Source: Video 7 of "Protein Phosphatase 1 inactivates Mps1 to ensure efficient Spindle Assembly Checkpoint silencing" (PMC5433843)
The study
The authors use cultured Drosophila S2 cells and biochemical assays to ask how the spindle checkpoint kinase Mps1 is regulated during mitosis, and whether its interaction with the phosphatase PP1-87B matters for it.

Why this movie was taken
According to the caption it shows cells expressing wild-type Mps1, the reference for cells expressing a version with a mutated PP1-docking motif, filmed separately. EGFP-Mps1 (green) is expressed under the Mps1 cis-regulatory region and reports where Mps1 is; mCherry-α-Tubulin (red) reports microtubules. Single merged panel, spinning disk confocal, 25 °C. Each frame is a maximum intensity projection of a z stack (0.8 µm steps), one every 7 min. The printed clock runs from -14 to 952 min, with 0 set by the authors at nuclear envelope breakdown. No scale bar is visible in the frames supplied. The genotype is taken from the caption only; no label in the frames confirms it.

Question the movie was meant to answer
How does a cell expressing wild-type EGFP-Mps1 progress through mitosis, how long does each stage last, and where is Mps1 over time?

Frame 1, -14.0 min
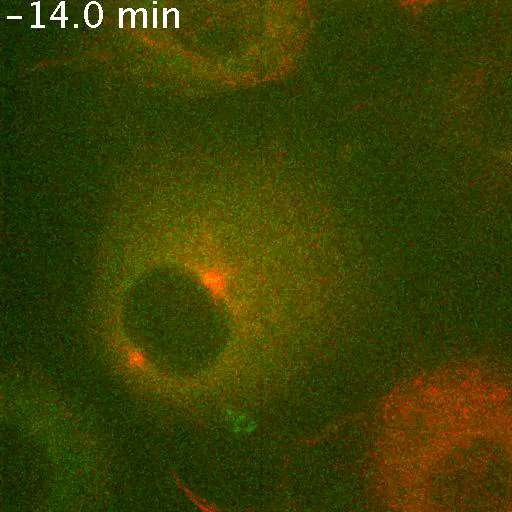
The central S2 cell is in prophase, preparing to build a spindle while its nucleus is still closed. It has two centrosomes on opposite sides of the nucleus, each a bright mCherry-α-Tubulin focus, so they have already separated and are nucleating astral microtubules; one focus is larger, perhaps because it nucleates more. The nuclear envelope still works as a barrier: tubulin is kept out, leaving a dark oval, which fits the authors' placing of envelope breakdown 14 min later.

EGFP-Mps1 is diffuse through the cytoplasm and weaker over the nucleus, with no kinetochore-like spots. Most of the kinase therefore seems to have no access to chromosomes yet, although a small nuclear pool could be hidden in the haze. The small EGFP-positive cluster near the cell's edge is of unknown identity. Neighbouring cells with tubulin arrays around dark nuclei look interphase.

From other work, Mps1 binds kinetochores lacking microtubule attachment and starts the checkpoint signal that restrains the APC/C, delaying anaphase. Mps1 activates itself by phosphorylation, so phosphatases such as PP1 must oppose it for the signal to end. This wild-type reference tests when Mps1 reaches and leaves kinetochores, and how long each stage lasts.

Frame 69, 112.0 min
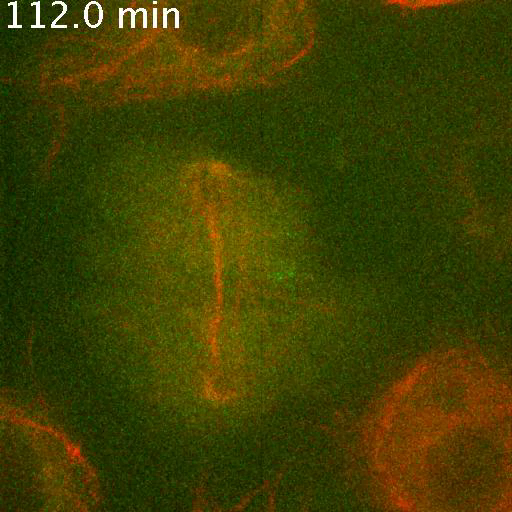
The cell has completed metaphase and separated its poles, after its kinetochores lost Mps1. At -7 min tubulin already enters the nucleus, reaching about two-thirds of its cytoplasmic level, while EGFP-Mps1 stays largely out. The envelope is therefore opening by degrees, which fits the semi-closed mitosis described in S2 cells (PMC6003134). By 0 min EGFP-Mps1 marks bright kinetochore spots between the two poles, as expected for kinetochores lacking stable attachments. The spots are still scattered at 7 min, line up at the equator by 14-21 min, fade from 56 min and are undetectable at 98 min, after a faint remnant at 91 min. Cytoplasmic EGFP stays constant, so bleaching cannot explain this. Mps1 thus outlasts alignment by over an hour: kinetochores at the equator may still be maturing their attachments and sending checkpoint signal.

Anaphase itself is inferred, since chromosomes are unlabelled. The spindle keeps its length to 98 min, is about 45% longer at 105 min and nearly twice as long at 112 min, when it forms one thin bundle, probably a compacted central spindle. No clear furrow is visible.

Microtubule attachment, and probably PP1 opposing Mps1 activity, could drive the release; this movie cannot separate them. Roughly 100 min to anaphase is slow beside the 30-40 min reported in other S2 cells (PMC3080273).

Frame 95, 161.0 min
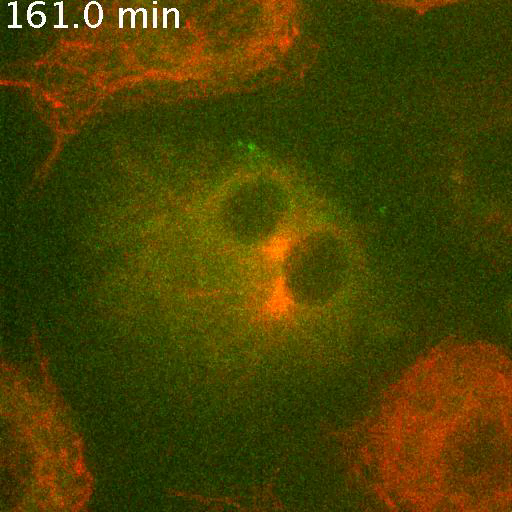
The cell has exited mitosis but apparently not divided: its anaphase poles fall back together, and it now holds two nuclei in what looks like one cytoplasm. Pole separation drops by about 40% between 112 and 119 min, to less than half its maximum by 126 min, and falls again between 147 and 154 min as the nuclei and foci meet. Rounded zones excluding both tubulin and EGFP-Mps1 appear near the poles by 119 min and then enlarge, so nuclear envelopes have reformed as barriers, supporting the earlier anaphase inference. The long bundle splits into strands by 119 min and shrinks to short remnants by 140 min. Losing this interpolar strut could let the poles recoil, and dynein on overlapping centrosomal microtubules could then draw them together; neither force is reported here.

A one-sided notch between the nuclei, present from 119 min, shallows by 161 min and may be an incomplete furrow that relaxed. Each nucleus keeps a bright tubulin focus, probably its centrosome, that enlarges early.

EGFP-Mps1 stays diffusely cytoplasmic, with no kinetochore spots returning, consistent with checkpoint signalling being over. Prolonged flattening on the substrate interferes with cytokinesis in S2 cells (PMC3080273), so this need not reflect Mps1.

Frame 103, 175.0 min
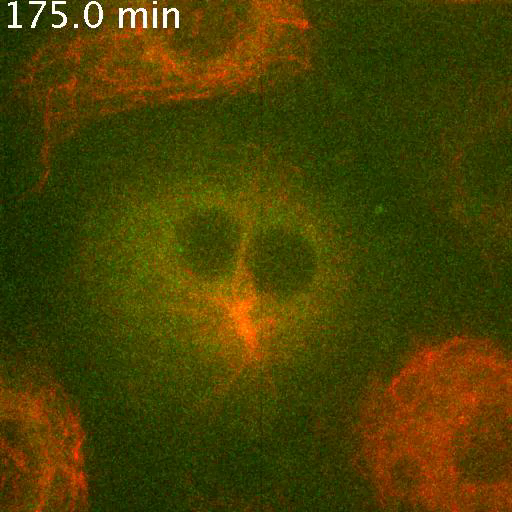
The binucleate cell is gathering its leftover mitotic microtubule organisers into one place. The two tubulin foci, separate at 161 min, touch by 168 min and by 175 min form a single elongated mass beside the paired nuclei, with faint fibres fanning into the cytoplasm. Minus-end-directed motors probably pull them together: in S2 spindles, dynein and the kinesin-14 Ncd cluster microtubule minus ends and centrosomes. Centrioles are unlabelled, so the mass could also be bundled microtubules without them. The interphase-looking neighbours have spread arrays and no comparable focus, so this cell has probably not finished rebuilding its interphase network.

The nuclei now lie side by side, separated by a thin tubulin-containing strip, perhaps microtubules or squeezed cytoplasm. No boundary divides the cytoplasm around them, which strengthens the case for failed cytokinesis.

EGFP-Mps1 remains cytoplasmic and excluded from both nuclei. The small EGFP cluster has dispersed or dimmed, leaving at most a faint dot beside one nucleus, so it does not look like kinetochore recruitment.

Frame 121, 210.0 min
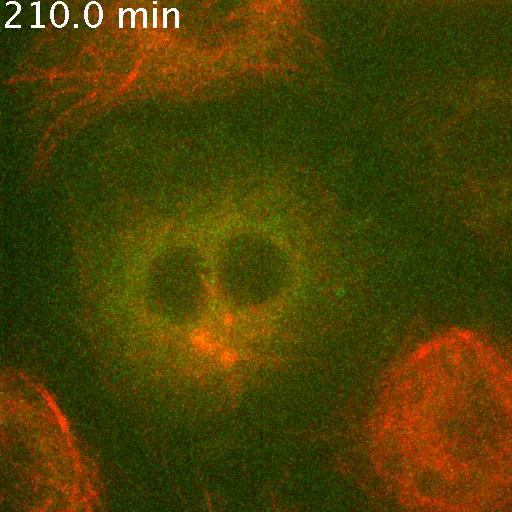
The binucleate cell stays in its post-mitotic state, and its shared microtubule organiser is being remodelled rather than fused for good. The elongated tubulin mass contracts by 182 min, resolves into two foci at 189 min, looks merged again at 196-203 min and shows about three small foci at 210 min. Several organisers are probably jostling while motors hold them together. Without a centriole marker, the third focus could be a centrosome, a fragment of pericentriolar material or a bundle end.

The fibres fanning from the mass have faded, and no dense array like the neighbours' has formed. In other work, Drosophila interphase centrosomes lose most of their nucleating material, so the organiser may be slowly winding down.

The nuclei pivot slightly but stay paired beside the mass, perhaps tethered to it by microtubules. Both still exclude EGFP-Mps1, with no kinetochore spots. A correction: the small EGFP cluster had not dispersed for good, since a diffuse patch appears beside one nucleus at 182-196 min before fading.

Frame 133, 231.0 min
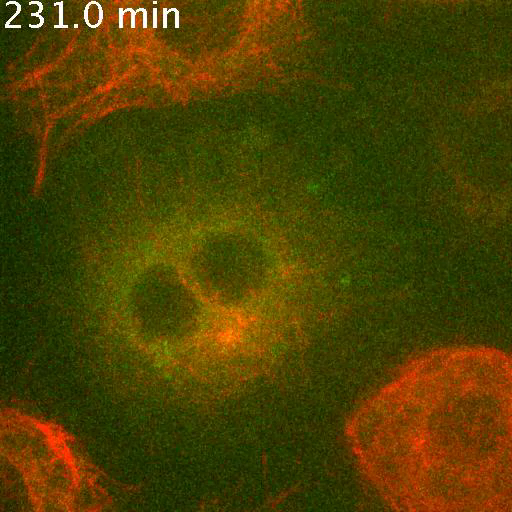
The binucleate cell has drawn its microtubule organisers back together, and the joint mass appears still able to anchor microtubules. The foci seen at 210 min are mostly one mass by 217 min, with a small extension toward a nucleus. Short fibres fan from it again at 224 min, and by 231 min it is looser and broader, with tubulin running more distinctly along the cleft between the nuclei. The renewed fibres weaken my earlier suggestion that the organiser was steadily winding down; its activity or bundling probably fluctuates.

The paired nuclei and the mass turn in the same direction, and the mass ends closer to the cleft. That supports the tethering idea: motors on the nuclear envelope, such as dynein, could hold the nuclei to these microtubules, though drift of the whole cytoplasm could look similar.

Both nuclei still exclude EGFP-Mps1. A faint EGFP patch with dots appears in the cytoplasm beside one nucleus at 231 min, perhaps the recurring cluster, and shows no kinetochore pattern.

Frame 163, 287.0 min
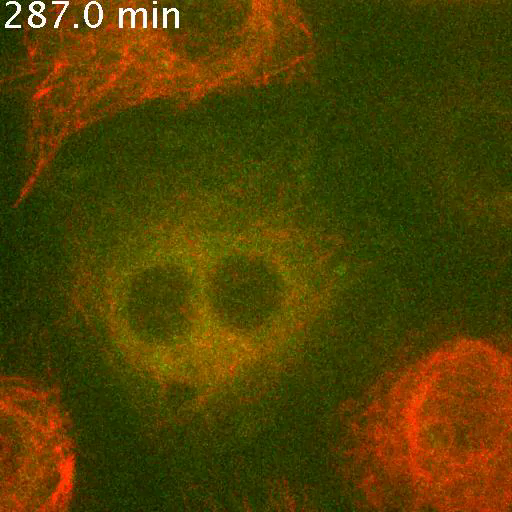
The binucleate cell gives up its shared microtubule organiser and shifts to a dispersed, interphase-like network. The tubulin mass is still compact at 238 min, breaks down to a small remnant by 252 min, and is no longer a distinct focus by 266 min. Meanwhile thin, wavy fibres appear around both nuclei and toward the cell edge, still far sparser than in the neighbours. Loss of a local focus while neighbours stay bright argues against bleaching.

In other work, Drosophila centrosomes shed pericentriolar material after mitosis, and interphase S2 microtubules form largely without them. Falling mitotic kinase activity probably drives this here, though loss of bundling could contribute. My earlier winding-down idea now looks right over the longer term, despite the flare at 224-231 min.

The nuclei become rounder and turn to lie side by side, still excluding EGFP-Mps1. The EGFP patch beside one nucleus recurs at 252-266 min, then fades. A small zone excluding both markers at 287 min could be a vacuole or a micronucleus.

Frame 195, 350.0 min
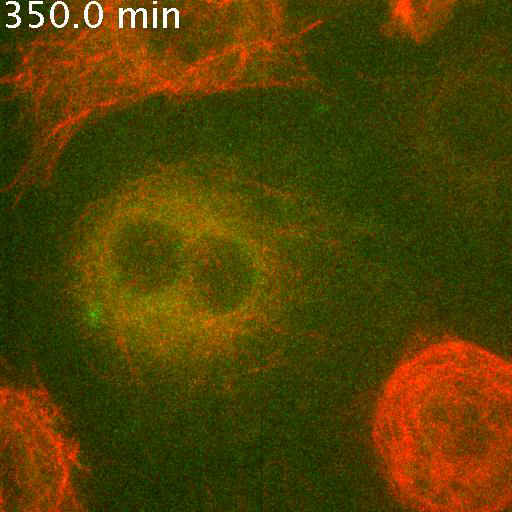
The binucleate cell is settling into interphase with an acentrosomal-looking microtubule network and no sign of re-entering mitosis. No tubulin focus returns. Thin fibres instead become clearer as arcs around the paired nuclei, most obviously at 336 min, and a few reach into the thin periphery by 350 min. This supports the organiser's dismantling, with microtubules probably now growing from dispersed sites and bending along the nuclei and cell edge. The array is still much weaker than the neighbours', which may reflect lower tubulin-reporter expression as much as fewer microtubules.

The nuclei press closer, leaving a thin seam at 336 min, then pivot together without fusing. Both still exclude EGFP-Mps1, with no kinetochore pattern.

A compact EGFP cluster sits in the outer cytoplasm from 308 min and persists to 350 min, so it is steadier than the earlier patches; it could be an aggregate or an autofluorescent vesicle. The small excluded zone is gone by 308 min, making a transient vacuole likelier than a micronucleus.

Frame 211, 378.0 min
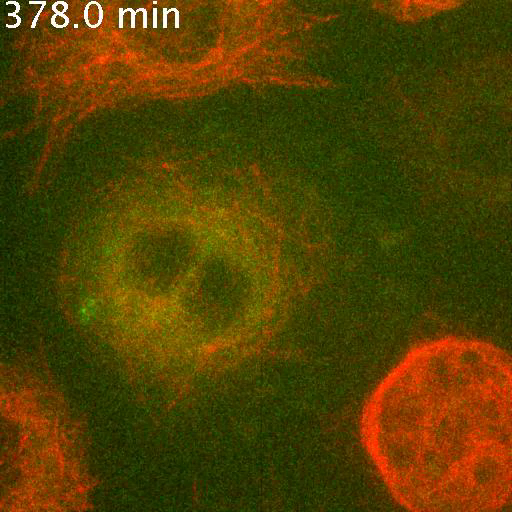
The binucleate cell remains in interphase, and its dispersed microtubule network spreads a little further. Short fibres at the edge are blurred at 364 min but by 378 min project outward around much of the cell, with no returning focus, as expected if microtubules grow from scattered sites. The nuclei shift only slightly, and a thin tubulin-containing line persists between them from 364 min. It is probably microtubules or cytoplasm squeezed between two envelopes rather than a late division, since the surrounding cytoplasm stays continuous.

Both nuclei still exclude EGFP-Mps1, with no kinetochore pattern. The peripheral EGFP cluster persists and loosens into a few dots by 371-378 min, fitting a group of vesicles or aggregates better than one solid body.

The rounded neighbour changes more: its curved filament array gives way to a dense band beneath the cell edge, while small tubulin-free zones, probably vacuoles, appear inside. Microtubules may be pushed outward by these or rearranged as the cell changes shape; no spindle is visible, so this does not indicate mitosis.

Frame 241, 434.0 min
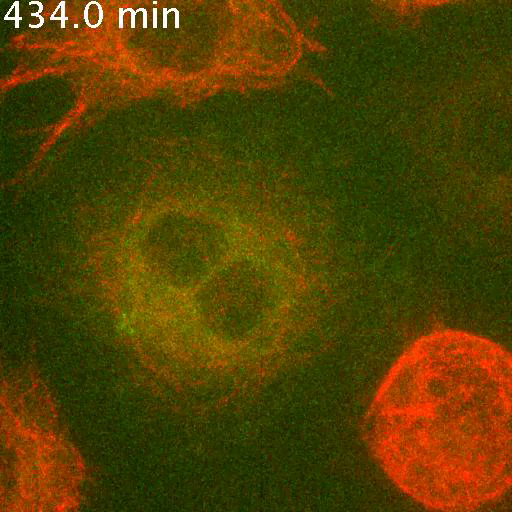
The binucleate cell remains in interphase, and its two nuclei change outline without growing steadily. Their projected areas rise by about a quarter from 378 to 392 min, fall back by 434 min and stay below those at 287 min. Such a reversal suits flattening, rotation or cytoplasm lying over the nuclei better than continued import and chromatin decondensation. They stay paired across a thin tubulin-containing seam, clearest at 420 min, and still exclude most EGFP-Mps1, with no kinetochore pattern.

Fine peripheral microtubules are distinct at 385 min, blurred around 406-413 min and partly visible again at 434 min, so the network seems to turn over rather than steadily extend. No organising focus returns. The EGFP cluster persists, compact at 406 min and looser by 434 min, when it lies nearer the nuclei; transport or cell-edge movement could explain this.

The rounded neighbour's submembrane band proves changeable: it thins, and an inner arc around a dark zone at 420 min is lost by 434 min. The upper neighbour gathers microtubules into tapered bundles, probably as its edge retracts between remaining attachments.

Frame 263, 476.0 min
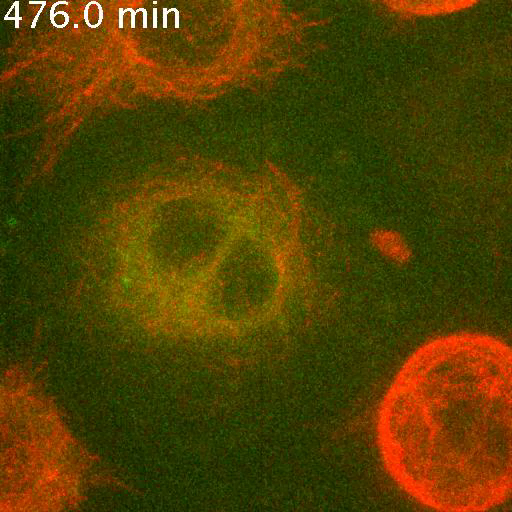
The binucleate cell stays in interphase while its microtubule network draws in around the nuclei. Fine outer fibres are still visible at 441 min; by 476 min tubulin is concentrated in curved arrays near the nuclei, with one arc along the cell's flank. A tapered extension at 455-469 min is then lost, so the edge is probably probing and retracting as microtubules turn over.

The nuclei stay paired, but one becomes a narrower oval beside a broader strip of cytoplasm containing tubulin and EGFP-Mps1. Nuclear rotation or pressure from the surrounding cytoplasm could explain the changing outline. Both still exclude most EGFP-Mps1, with no kinetochore pattern; the cytoplasmic EGFP cluster shrinks to a faint dot.

The rounded neighbour's submembrane tubulin band thickens around clearer inner zones, without a spindle. A tubulin-containing body outside the cells, seen from 462 min and shifting position between frames, is probably a loose cell fragment. The upper neighbour's tapered bundles splay into finer fibres, so its bundling was reversible.

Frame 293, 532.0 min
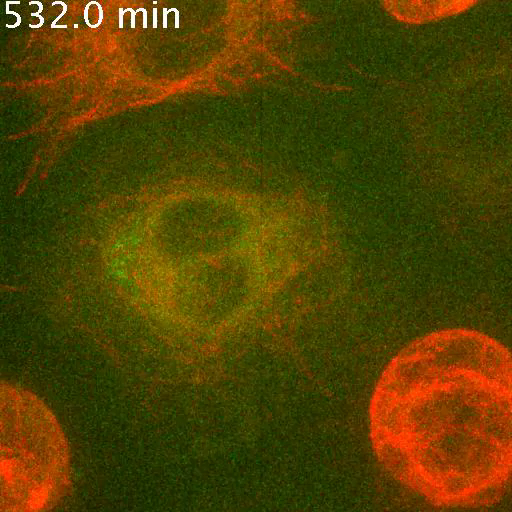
The binucleate cell remains in interphase and extends sparse microtubules outward again, partly reversing the retraction seen at 476 min. The arc along its flank disappears by 504 min, and by 532 min thin fibres reach well beyond the perinuclear array. No organising focus returns, so growth from dispersed sites remains the likeliest explanation.

The nuclei stay paired, but one becomes fainter at 532 min and the seam loses definition. Cytoplasm above or below that nucleus, merged in projection, could explain this; with no spindle or kinetochore spots, envelope breakdown is unlikely. The EGFP cluster expands from a faint dot into many puncta at the cell's flank, clearest from 511 min. This looks more like gathering vesicles or aggregates than Mps1 on chromosomes, though their identity is unknown.

The rounded neighbour's submembrane band thins into inner arcs around a darker central zone, probably its nucleus. The lower-left neighbour loses its edge processes by 490 min and rounds, then probably enters prophase: bright tubulin foci appear abruptly at 525 min, and by 532 min two lie beside a darker, nucleus-like zone. They are probably centrosomes maturing for mitosis, as in the central cell at -14 min.

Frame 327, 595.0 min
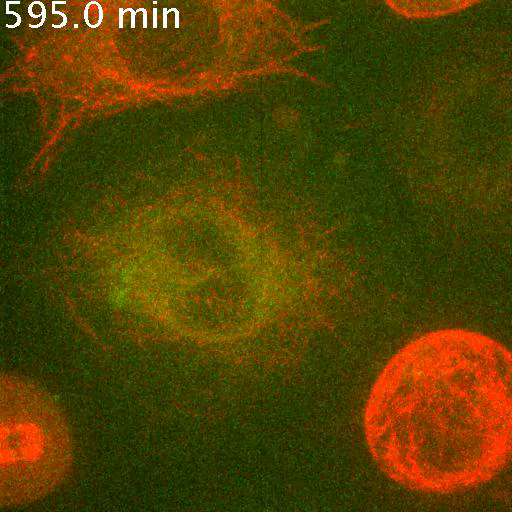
The lower-left neighbour has very likely entered mitosis. At 539 min two bright tubulin foci still sit beside a dark, nucleus-like zone; that zone is lost by 553 min, when at least three foci lie in a cytoplasm of diffuse mCherry-α-Tubulin, and from 560 min one compact, spindle-like body replaces them. The nuclear envelope therefore probably opened around 546-553 min. The extra focus could be a third centrosome or a fragment, later gathered into a pole; such clustering can delay attachment. The dark centre at 595 min could be chromosomes excluding tubulin or a tilted spindle viewed partly end-on. No EGFP-Mps1 spots are evident there, but this cell may express little reporter, so its checkpoint state cannot be read.

The binucleate cell remains in interphase, extending short, changing microtubules around much of its edge without a returning focus. Both nuclei are distinct again at 581 min, supporting overlying cytoplasm rather than envelope breakdown. EGFP puncta persist at its flank, merging into a looser patch by 595 min.

The right-hand rounded neighbour replaces its inner arcs with a criss-crossing, then denser mesh, probably by microtubule turnover, with no spindle visible.

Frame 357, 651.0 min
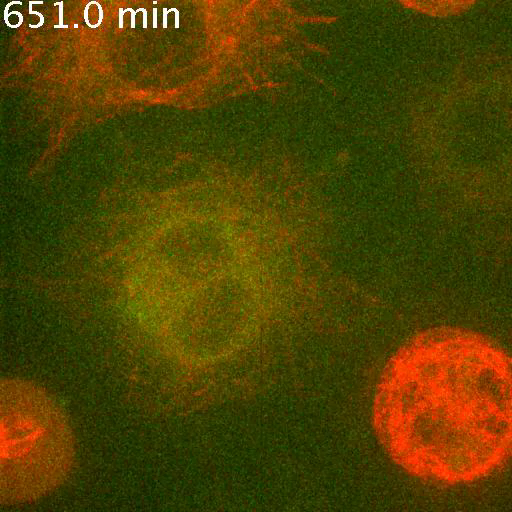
The lower-left neighbour remains in mitosis, and its spindle is reorganising. Its tubulin body stays compact around a darker centre for much of the interval, then by 651 min opens into separate, slanted bundles. The spindle may be tilting or beginning anaphase; no clear pole separation or furrow is visible, so anaphase cannot be called. A spindle-like body has now persisted for about 90 min, roughly as long as the central cell's mitosis before anaphase, so a checkpoint delay is possible but not shown.

The binucleate cell stays in interphase. Its peripheral microtubules keep changing, with a few long fibres at 651 min and no returning focus. Both nuclei still exclude most EGFP-Mps1, and the flank puncta, distinct at 602-637 min, blur into a weak patch.

The right-hand neighbour's tubulin mesh reshapes around shifting dark zones. The large zone I took for its nucleus gives way to several smaller ones by 651 min, so vacuoles or overlying microtubules may have contributed to it; no spindle is visible.

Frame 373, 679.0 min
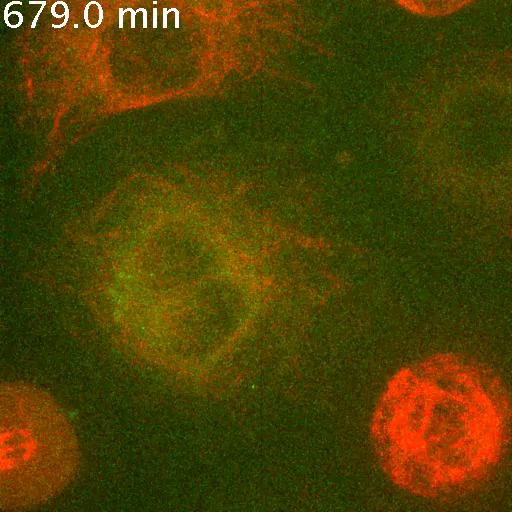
The lower-left neighbour remains in mitosis, and the opening of its spindle at 651 min now looks like tilting rather than early anaphase. Its tubulin body is compact again by 658-665 min and forms thick bundles around dark gaps at 679 min, without pole separation or a furrow. A spindle-like body has persisted for about 2 h, already longer than the central cell took to reach anaphase. Unsatisfied checkpoint signalling could hold it there, but no EGFP-Mps1 spots show this.

The binucleate cell stays in interphase. Its microtubules remodel unevenly: fine fibres beyond the lower nucleus are largely lost by 679 min, while an arc and longer fibres persist on the opposite side. EGFP puncta recur at the flank, and the nuclei still exclude most EGFP-Mps1.

The right-hand neighbour narrows slightly as its mesh gathers into a thick ring around a darker centre, perhaps its nucleus. The cell is probably rounding or contracting; no spindle is visible.

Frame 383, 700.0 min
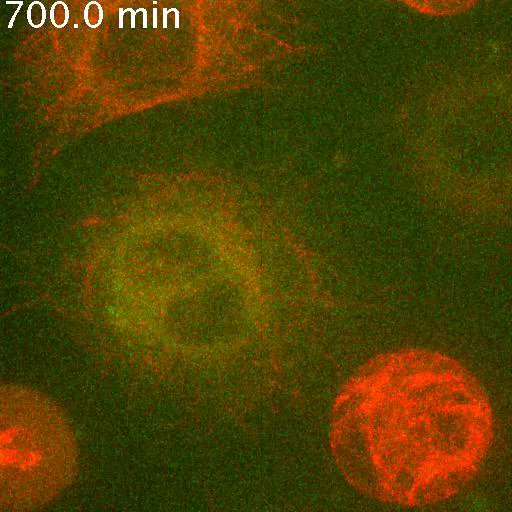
The right-hand neighbour is spreading or flattening again, so the contraction suggested at 679 min did not continue. Its outline widens by 700 min, and its thick tubulin ring is clearest around a rounded dark centre at 686-693 min, then gives way to curved bundles crossing the cell. The clear, round centre supports a nucleus inside an interphase microtubule cage; by 700 min microtubules above or below probably obscure it in projection. No spindle is visible.

The lower-left neighbour remains in mitosis. Its spindle-like body is compact at 686 min and shows two thick bundles at 700 min, without a furrow or clear pole separation. It has now persisted about 140 min, so delay remains plausible, although its cause is unreadable without EGFP-Mps1 spots.

The binucleate cell stays in interphase: a tapered extension at 686 min is lost by 693 min, while long fibres reach outward elsewhere by 700 min, consistent with continued microtubule turnover. Both nuclei still exclude most EGFP-Mps1, and the flank puncta shrink to a faint spot.

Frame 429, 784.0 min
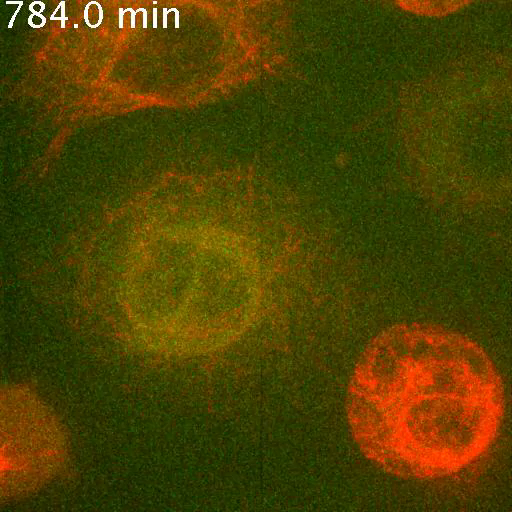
The binucleate cell remains in interphase, but its nuclei press closer and stand out less from the cytoplasm. Both are distinct and separated by a thick strip at 714-728 min; from 742 min they sit flush across a thin seam, nearly lost at 770 min and visible again at 784 min, inside one shared perinuclear rim. Cytoplasm above or below the nuclei, or some EGFP-Mps1 entering them, could lower the contrast; no kinetochore spots appear. Short peripheral microtubules keep changing, no organising focus returns, and the flank puncta are gone by 784 min.

The lower-left neighbour keeps a compact or bundled spindle through 756 min, about 200 min after it formed. The tubulin body then broadens, and by 784 min the cell has lost its round outline. This could be anaphase or mitotic exit, but too little of the cell is visible to decide.

The right-hand neighbour shows a rounded zone encircled by tubulin, clearest at 784 min, strengthening the case for a nucleus; smaller dark zones are probably vacuoles.

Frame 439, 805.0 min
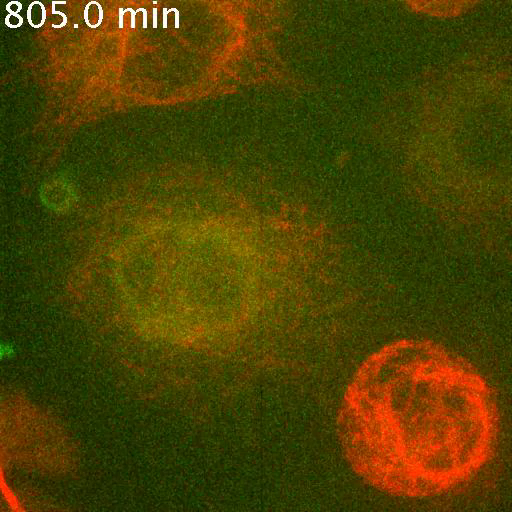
The lower-left neighbour is probably leaving mitosis after its long arrest-like phase. Its bright tubulin body is gone from the visible part by 791 min as its edge becomes ragged, a second lobe appears beside it at 798 min, and by 805 min one thick, curved bundle lies there. This recalls the central cell's compacted bundle at 112 min, so it could be a late central spindle, but a bundle in another cell is possible; division cannot be confirmed.

The binucleate cell stays in interphase. Its nuclei blur together at 791 min, then appear as a small oval beside a larger, fainter one, probably through rotation or overlying cytoplasm. Neither shows kinetochore EGFP-Mps1 spots, and peripheral microtubules keep turning over without a focus.

The intense two-lobed body at 798 min and the ring at 805 min lie outside the cells and appear abruptly; they are probably drifting autofluorescent debris or microbes, not recruited Mps1. The right-hand neighbour's nuclear cage is obscured by mesh at 798 min and returns as curved bundles, with no spindle.

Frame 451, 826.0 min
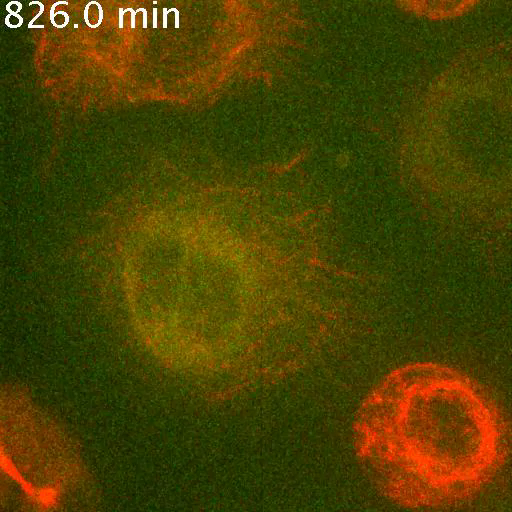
The lower-left neighbour still looks as if it has left mitosis, although its microtubules stay heavily bundled. Its outline remains irregular, and its diffuse mCherry-α-Tubulin stays below the level it had while rounded. A bright focus lies apart from the thick bundle at 812 min and meets its end by 826 min; it is probably a centrosome or a gathered bundle end. Such a focus does not require a spindle, since the central cell kept bright foci for about two hours after its anaphase. The bundle could be a late central spindle or an interphase bundle. A persisting mitotic spindle is less likely but not excluded, because its other end lies out of view.

The binucleate cell remains in interphase. Its nuclei blur at 812 min, but by 826 min they appear as a smaller and a larger zone across a faint seam, favouring overlying cytoplasm over nuclear fusion. Individual peripheral fibres lengthen or become easier to see by 826 min. EGFP-Mps1 stays mainly cytoplasmic, with no kinetochore spots.

The right-hand neighbour's crossing bundles resolve into a thick tubulin ring around an off-centre dark zone, again supporting a nucleus caged by interphase microtubules. The EGFP-channel ring outside the cells reappears elsewhere at 812 min and then vanishes, which fits a drifting body.

